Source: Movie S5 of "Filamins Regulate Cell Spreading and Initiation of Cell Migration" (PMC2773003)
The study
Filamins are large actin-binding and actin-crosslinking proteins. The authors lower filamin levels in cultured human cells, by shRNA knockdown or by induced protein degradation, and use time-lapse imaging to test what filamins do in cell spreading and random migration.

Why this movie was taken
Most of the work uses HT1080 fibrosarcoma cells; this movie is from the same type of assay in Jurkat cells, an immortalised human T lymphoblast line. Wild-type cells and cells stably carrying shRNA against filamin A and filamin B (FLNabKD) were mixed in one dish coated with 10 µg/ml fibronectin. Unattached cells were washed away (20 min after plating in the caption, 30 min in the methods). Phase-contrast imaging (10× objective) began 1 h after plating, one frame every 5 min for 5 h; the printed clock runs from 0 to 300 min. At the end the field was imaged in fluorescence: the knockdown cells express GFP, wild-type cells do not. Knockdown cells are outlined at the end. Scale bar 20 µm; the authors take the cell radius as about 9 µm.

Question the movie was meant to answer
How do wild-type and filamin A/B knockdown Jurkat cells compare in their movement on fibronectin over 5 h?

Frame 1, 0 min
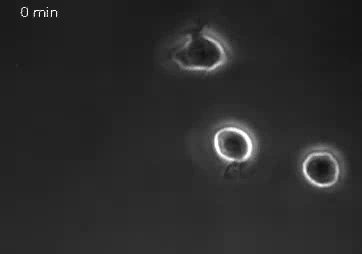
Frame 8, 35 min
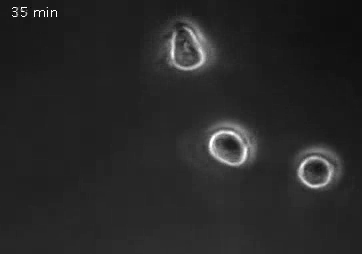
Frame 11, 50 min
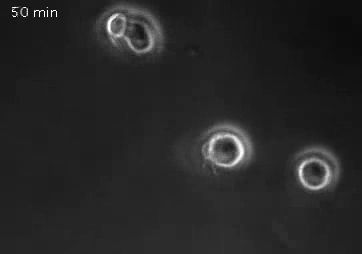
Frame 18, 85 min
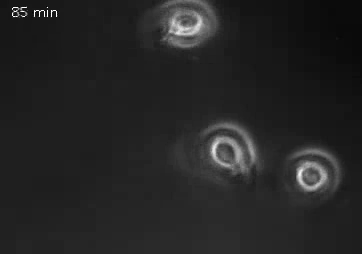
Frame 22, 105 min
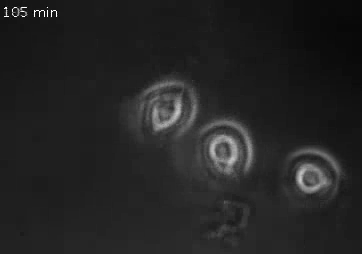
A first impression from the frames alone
The knockdown cell turns over fronts as often as the wild type but gains almost no travel from them for 210 min. Seen: the middle cell shows thin processes, fans, forked prongs and lobes in many frames (for example 0, 25, 60, 85, 170, 175, 190, 200, 205 min), most gone or moved within one or two frames, while its body stays within a few micrometres after drift correction. The wild-type cell's fronts are also short-lived, yet some carry the body by half to one diameter within 5-10 min. So the visible difference is the yield of travel per front, not whether fronts form. Inference: filamin loss may weaken the link between the actin network and integrins, or the transmission of myosin force, while sparing protrusion. One wild-type and two knockdown cells cannot establish this.

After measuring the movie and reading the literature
Busy edges, no travel in one filamin-knockdown cell
In one of two filamin-knockdown cells in this movie, small short-lived protrusions kept forming for three and a half hours while the body stayed within half a cell width, whereas the single normal cell beside it made more and larger protrusions and moved about one radius around each.

What the claim needs and lacks comes first. A lower travel per front caused by filamin loss needs blind, size-matched scoring of many cells, with adhesion, actin flow and traction. None can be run here. The movie has one wild-type and two knockdown cells, only one of the two knockdown cells shows the pattern, and no other Jurkat movie exists. A rough size-matched test found a gap, but the same gap in frames with little or no front, so it does not isolate fronts.

What is seen in that one cell is clear. After drift removal it ended about 1 µm from its start at 210 min and never strayed more than about 7 µm, while the wild-type cell ended 46-48 µm away. Its mean squared displacement hardly grew with time, so it was confined, not merely slow.

It was also active. I scored fronts by eye, not blind, in 32 of 43 frames. 'As often as the wild type' is overstated: a crude dark-feature measure exceeds background in 53% of its in-focus frames against 72%, with medians of 44 and 73 px. The second knockdown cell has almost no fronts.

Over 30 fronts the body shifts 0.07 radius towards the front and 0.08 back; over 28 wild-type fronts it shifts 0.72 and a further 0.36. Against a simple yield story, movement does not rise steadily with front area in either cell, and the wild type's directional bias is significant at 5 min but not at 10 min. Consecutive fronts in the middle cell turn by a median of 90°, as random directions would.

From about 215 min this cell elongates, its front signal doubles and it passes 9 µm. By the authors' criterion it becomes motile. Its late fronts still give no clear directional movement, so no clean switch is shown.

The best reading, about 65%, is an unpolarised, weakly spread cell before a late start. That is largely the paper's point: about half of knockdown Jurkat cells are non-motile against about 9% of wild type, some convert later, and the text mentions 'non-migrating cells with active membranes'. Ordinary cell variation remains possible. Cause and mechanism are untested. FLNa-null neutrophils also extend pseudopods normally yet translocate poorly, from failed rear retraction with increased adhesion; FLNa-knockdown glioma cells pull harder and move faster.

In HT1080 movies, 1 of 2 tracked ASB2α cells ruffled while staying put; the other shifted. What is left as new is a per-front description of one cell.

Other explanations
1. Filamin loss weakens actin-integrin coupling or force transmission while sparing protrusion (first reader). About 10%. Tests needed: actin flow, adhesion and traction per front, in many cells; none can be run on phase images. For: near-zero net shift over 30 fronts in 1 cell. Against: protrusion is not fully spared; 1 of 2 knockdown cells hardly protrudes; the step gap exists in little-front frames too; FLNa-null neutrophils adhere more and fail at Rho-driven rear retraction.
2. Fewer and smaller fronts alone explain the lower travel. About 10%. For: 53% against 72% of frames, 44 against 73 px. Against: size-binned steps still differ 3-6 fold, though that measure is crude.
3. Ordinary cell-to-cell variation or loose attachment unrelated to filamin. About 15%. For: 1 cell; about 9% of wild-type Jurkat cells are non-motile in Fig. 9D; the brighter-GFP knockdown cell is the more active. Against: population difference p = 0.003 in Fig. 9D.
4. Drift, defocus or debris. Rejected for the main result: fronts are clear in focused frames (0-65 and 160-210 min), and the right cell gives a median of 0 px on the same measure.

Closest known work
Nearest: PMC2773003 (source, opened), which states active membranes without migration and delayed initiation in knockdown cells. Left as new: only a per-front description of 1 knockdown Jurkat cell.
PMC3808352 (opened, passages): FLNa-null mouse neutrophils have normal pseudopods and polarity but poor translocation, from defective RhoA/myosin tail retraction, with more adhesion. Same: protrusion present, translocation impaired. Differs: polarised, long-tailed cells under fMLP; here a round Jurkat cell on fibronectin with filamins A and B lowered.
PMC8253861 (opened, passages): FLNa-knockdown U87 cells polarise late but migrate faster with higher traction; partly against a general loss of force.
PMC3914813 (search opening only, not opened): transient lamellipodia form and retract in all directions and a stabilised one sets direction; a lead only.

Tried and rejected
Mask area outside an opened body mask as front size: contaminated by halo and debris. Drift as the cause of immobility: rejected by two-cell comparison. Cancellation of real steps in alternating directions: not sufficient, because single fronts give about zero net shift. Size-matched yield: gap found, but equally in little-front frames, so not specific. Forward projection with permuted directions: wild type positive at 5 min only, middle cell at neither lag. GFP level: brighter cell more active, but GFP does not measure filamin. S1 and S2 unoutlined cells as active but still controls: both tracks shifted, without drift correction, so not usable.

